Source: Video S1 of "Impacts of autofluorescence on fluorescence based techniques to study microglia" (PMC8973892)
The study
The authors examine how the natural fluorescence (autofluorescence) of microglia, the resident immune cells of the brain, bears on flow cytometry, immunofluorescence staining and live imaging in mice.

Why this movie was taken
It is the in vivo part of the live imaging work. Microglia in the somatosensory cortex of an anaesthetised Cx3cr1-GFP mouse (heterozygous, 9-11 weeks old, no other treatment stated) were filmed through a chronic cranial window by 2-photon microscopy. A single 820 nm laser excited both signals. Green is GFP, which marks microglia (collected at 500-550 nm); red is autofluorescence (collected at 600-656 nm); where the two overlap the image looks yellow. There is one merged panel of 10 frames, 10 min apart, with a printed clock running from 0 to 90 min. Scale bar 10 µm.

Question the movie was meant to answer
Can both signals be followed together in the living brain, where does the autofluorescent signal lie relative to the microglia, and does its position change, or not, over the imaging period?

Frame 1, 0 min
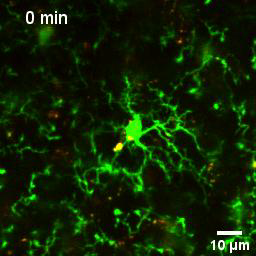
The system is the microglial network of the living somatosensory cortex. One GFP-labelled cell lies in focus: a compact soma, roughly 10 µm long, sends out branching processes that reach some 30-40 µm. Around it are process fragments and blurred somata of neighbours, cut by the thin optical plane. In healthy cortex, microglial somata mostly stay put while their processes extend and retract over minutes, sampling synapses and debris. What they engulf goes to lysosomes, where indigestible oxidised lipid and protein can build up as lipofuscin, a broad-emitting material and the probable main source of the autofluorescence here.

The central cell looks ramified and surveying, with fine branches and no swollen, retracted or one-sided shape to suggest a response to injury. Its strongest autofluorescence is a deposit at the lower edge of the soma and a larger, lobed body a few micrometres away, apparently along a thin process, as expected of perinuclear lysosomes. Overlap with GFP fits storage inside the cell, although lipofuscin's own emission could spill into the GFP band. Weaker grains lie beyond GFP-labelled processes, some near their tips, and may belong to unlabelled cells such as neurons.

The following 90 min will test whether these deposits hold their places while the processes move.

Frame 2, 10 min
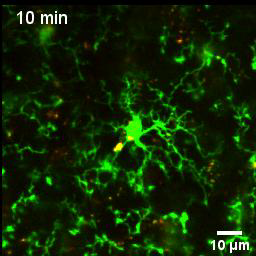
The microglia are surveying: their distal branches have been rebuilt within 10 min, while somata and main trunks hold still. Below the central soma, the GFP-labelled bridge that closed a loop between two arbours has gone. The branch on one side now curls into a small ring, and the other ends in a bushier cluster. Fine side twigs have thickened around the process above the soma, and a long process on the far side now ends in a distinct bulb. Gains and losses occur in many directions, which fits undirected sampling rather than convergence on an injury. Such remodelling is known to depend on actin turnover, though a branch tilting out of the thin plane could also seem lost.

The autofluorescent deposits have not followed. The one in the soma and the lobed body on its thin, persistent process keep their places, probably as lysosomal stores in the stable proximal part of the cell. Several grains outside the GFP signal also stay put, so a shift in focus is unlikely to explain all the branch changes.

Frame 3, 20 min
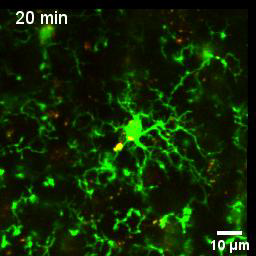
The microglia keep surveying, and two arbours now appear to meet. The long process that ended in a bulb has lost that swelling, and a faint GFP-labelled filament links its bend to the thick branch of a neighbour below. Either cell may have grown this link, and in a thin plane the two could still pass without touching. In cultured neonatal retina, repulsion on contact is thought to help space microglia (PMC8608893); whether cortical processes here respond to each other in that way is not yet shown. Nearby, a branch cluster has closed into a loop, while the process above the central soma has exchanged twigs, thinning along one flank as they fan out thicker along the other, so gains and losses still occur side by side.

The autofluorescent deposits at the soma and on its thin process have again stayed put. Beside the neighbour's thick branch, a GFP-labelled tip has reached the spot where a grain lay outside it. Overlap there probably arises because the process moved, not the grain; whether it is touching, engulfing or merely overlying the grain cannot be told.

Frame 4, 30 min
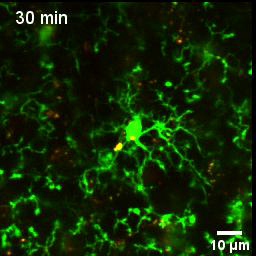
The microglia keep exploring, and the contact suggested at 20 min has not lasted. The long process still ends near its bend, but the filament no longer spans the gap to the neighbour's thick branch; this would fit withdrawal after contact, though it may have left the plane. As that link goes another forms: a thin GFP-labelled thread now runs from the end of the central cell's lower trunk toward the arbour beyond, where the closed loop has opened into separate arms. Below the central soma, the curled ring has gone and the cluster has spread into a hollow cup, while a side branch now joins its trunk to a tip that looked isolated before. Actin-driven remodelling probably underlies these mixed gains and losses.

In the upper neighbour, soma and main process dim together and a distant autofluorescent patch fades too, so a slight local focus change is likelier there than retraction.

The lobed body holds its place, but the soma deposit has moved about 0.8 µm along the lower edge of a soma that itself stays still, probably lysosomes shifting inside the cell or another part of the cluster entering the plane. Beside the neighbour's branch, a grain remains outside the GFP-labelled tip while another speck overlaps it, so uptake of the outer grain is not supported.

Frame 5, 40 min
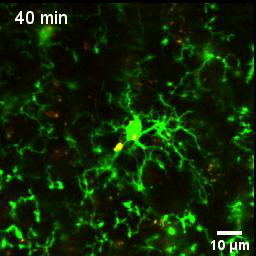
The microglia keep surveying, and the central cell both grows and withdraws branches while its soma and main trunks stay fixed. A side branch now reaches roughly 7 µm sideways from the trunk below the soma, and the main branching hub has broadened into a star-shaped node, probably with short twigs or pooled cytoplasm. The hollow cup has collapsed into a flatter arbour with a new blunt tip. The long process now shows two thin strands that meet at a bright tip, again near the neighbour's territory but without a visible link. The thread from the lower trunk toward the arbour beyond has gone, whether by retraction or by leaving the plane.

The upper neighbour's soma and main process have brightened again together, which supports the earlier suspicion of a focus change there.

The neighbour's GFP-labelled clump has thinned and shifted beside the autofluorescent grain, which remains outside it; again the process moves around the deposit. The central cell's lobed body holds its place. Its soma deposit has shifted by a further 0.7 µm or so and now points inward from the edge, which fits lysosomes being rearranged near the nucleus, though a different section through a cluster could look alike.

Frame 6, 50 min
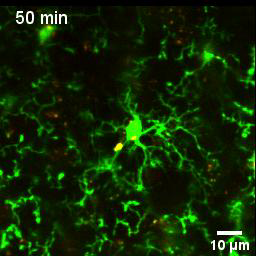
The microglia keep surveying, with the central cell extending some branches while pulling in others. The side branch that reached out from the trunk below the soma by 40 min is still there, so that probe has lasted at least 10 min. Just below it, an older oblique branch, present since the start, has been pulled in or folded into a compact tuft near its base, and the star-shaped hub has slimmed. In the adjoining arbour the blunt tip has gone, and a faint GFP-labelled filament now runs toward the trunk's end, close to where the loop opened at 10 min; contact remains uncertain. Farther out, the same arbour has pushed out a stout, bulb-tipped extension of about 5 µm. The long process has lost its bright tip and its paired strands have dimmed, through retraction or loss from the plane.

The lobed autofluorescent body stays on its process despite this rebuilding nearby. The soma deposit has flattened back along the soma's edge without returning to its original place, which could be lysosomes shifting locally or a slightly different section through them. The grain by the lower neighbour also stays put while GFP-labelled swellings around it fade.

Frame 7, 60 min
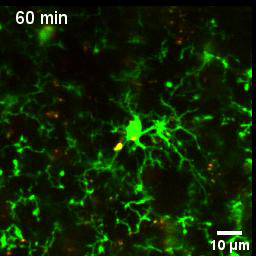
The central microglia thickens branches on one side of its arbour as it remodels others. Its main branching hub, which had slimmed at 50 min, has thickened again into a star-shaped node with a stouter trunk, much as at 40 min, so this swelling comes and goes; cytoplasm moving in or short twigs folding back could produce it. Below the soma, the compact tuft has opened into forked twigs bordering an unlabelled space, probably a neuronal soma or a vessel. Farther out, two thin strands that had dimmed by 50 min are distinct again and diverge to separate ends, so loss from the plane now looks likelier than full retraction. In the arbour beyond the lower trunk, a branch has lengthened by roughly 5 µm.

The lobed autofluorescent body and soma deposit have held position through this interval. A weak autofluorescent streak now reaches from the lobed body toward the soma, perhaps a small lysosome moving along the process or one entering the plane. Outside the GFP signal, grains beside the thin strands look slightly rearranged but remain in place as a cluster, with no clear uptake.

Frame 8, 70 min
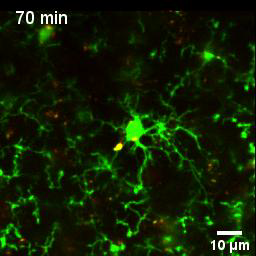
The central microglia has slimmed its branching hub again, and its trunk looks thinner. GFP is somewhat dimmer across the whole field, but the hub has lost far more than its surroundings, so short-lived pooling of cytoplasm or folding of twigs probably explains its repeated swelling. Below the soma the forked twigs have largely withdrawn, leaving the arched side branch that already stood above them, while the curved branch beyond the hub has become stouter. The process above the soma keeps shortening: its visible tip now lies about 7-8 µm nearer the soma than at the start, through slow retraction or a tilt out of the plane. Farther out, one of the two thin strands has shortened, whereas the other now carries a small swelling at its former tip, with faint side filaments spreading from it, as expected of a process branching anew to sample.

The lobed autofluorescent body has not moved. The soma deposit has edged on by about 0.4 µm, so that it now lies nearly 2 µm along the soma's edge from its starting place, and the streak near the lobed body has faded, so it was transient. The grains beside the strands remain a cluster. Near the lower edge, a GFP-labelled swelling now abuts an autofluorescent grain already there at 60 min; contact is possible, but uptake is not shown.

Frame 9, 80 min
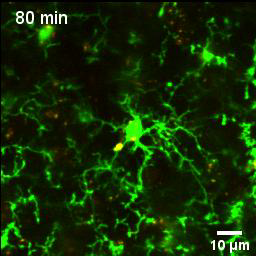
The microglia keep surveying, but much of the sudden gain in GFP-labelled branches this interval is unlikely to be growth. GFP brightens across the whole field after the dim view at 70 min, even in the unlabelled space beside the central cell, and filaments, dense arbours and some extra autofluorescent grains appear together, so a change in imaging depth or signal level is likely. The upper neighbour's thick, lobed process beside its soma could be real swelling or a new section through it. A diffuse GFP-labelled body, about 6 µm across, has grown brighter some 20 µm from the central soma, which sends a fine process toward it; it may be a neighbour's soma or a broad tip just outside the plane.

Shape changes in the central cell are safer evidence. The tuft above its soma is forked but no longer than before, the hub's curved branch has thinned, and the lower trunk has thickened near its base and continues into a knobbly extension. A bushy cluster below the soma has slimmed into a smoother process.

The lobed autofluorescent body has not moved, while the soma deposit has slipped back about 0.6 µm along the soma's edge. A GFP-labelled thread now runs more clearly from the soma through the lobed body to that process, supporting storage inside the central cell. Near the lower arbour, a new GFP-labelled swelling abuts grains already there at 70 min; again the process has probably come to the grain, without evidence of uptake.

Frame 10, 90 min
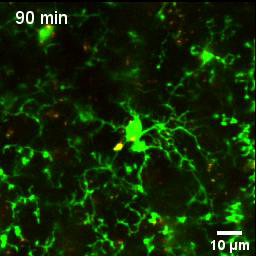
The central microglia has suddenly swollen at the base of its lower trunk, where a rounded GFP-labelled bulge about 6 µm across now sits just under the soma. The soma and nearby branches keep their places, so a focus change is an unlikely cause. Cytoplasm has probably pooled there, or a broad membrane fold has formed, although a structure entering the plane is possible. Farther down, the trunk's knobbly extension has gone, leaving a blunt end, and the long process has built a closed loop near its tip. The process above the soma is at its shortest, having drawn in by about 9 µm over the recording, through retraction or gradual tilt.

The upper neighbour's thick process has thinned and now ends in a ring, with another beside the soma. These could be cup-like tips or curled branches; uptake is not shown. Several other processes have become bulb-ended.

The lobed autofluorescent body has stayed fixed for 90 min while surveying branches were rebuilt around it, fitting stable lysosomal storage. The soma deposit is less strictly fixed: it holds still in this interval but ends about 1.2 µm along the soma's edge from where it began. Near the lower arbour, a GFP-labelled swelling now partly overlaps the long-standing grains, again without proof of engulfment.

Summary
Microglia survey living cortex by extending and retracting actin-driven processes from a stable soma and main trunks; material they engulf goes to lysosomes, where indigestible residues can accumulate. The central cell remodelled its distal branches in every interval without visibly converging on one target. A bridge between two arbours was lost by 10 min; an apparent contact with a neighbour's territory at 20 min was gone by 30; a side branch extended at 40 persisted, while an older branch below it shrank into a tuft at 50; the branching hub thickened at 40 and 60 and slimmed at 50 and 70. The process above the soma drew in steadily, by about 9 µm in all, unless it tilted out of plane. GFP dimmed across the field at 70 and rose everywhere at 80 min, so some gains then were probably a depth or signal change. At 90 min a 6 µm bulge appeared beneath the soma. Throughout, a large autofluorescent body on a proximal process kept its place, while the deposit at the soma's edge crept along it. They are probably lysosomal lipofuscin, although no lysosomal marker was used; in young adult mouse cortex, 80% of such microglial signal lay in CD68-positive lysosomes (PMC10624656). Uptake of material was never shown.

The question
Largely yes. Both signals can be followed together: all ten frames show them. The strongest autofluorescence near the central cell lies at its soma edge and about 6 µm away on a thin process; the frame at 80 min shows that connection best. Weaker grains lie outside GFP-labelled cells. The body on the process stays within roughly 0.1-0.2 µm. The soma deposit stays in the soma but moves nearly 2 µm along its edge by 70 min, mostly between 20 and 40 min, then part of the way back. Position is therefore stable at the scale of the cell, not wholly fixed within it. The shifting image borders suggest drift correction, so this is relative, not absolute, stability. One thin plane, 10 min gaps and possible lipofuscin emission in the GFP band leave exact intracellular location, small or fast movements, and the grains' owners unresolved.

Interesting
1. The central cell's two deposits behave differently: the larger one, on a process, is fixed, while the one in the soma shifts. The large store may be anchored or too bulky to move, and the smaller one carried or jostled near the nucleus, or seen in different sections. The contrast is clear; mechanism is a guess. Test with a lysosomal dye, faster z-stacks and microtubule disruption.

2. The bulge at 90 min could be pooled cytoplasm, a broad membrane fold, an early phagocytic structure or another cell entering the plane. I am confident it appeared, unsure what it is, since it occurs only in the last frame. Test with longer, faster z-stacks, a membrane label and markers of dying cells.

3. GFP-labelled swellings repeatedly came beside stationary grains near the lower arbour, and partly overlapped some at 20, 30 and 90 min. Microglia may revisit such sites, or meet them by chance. Confidence in targeting is low. Test by comparing contact rates with randomised positions, using neuronal labels and spectral unmixing.

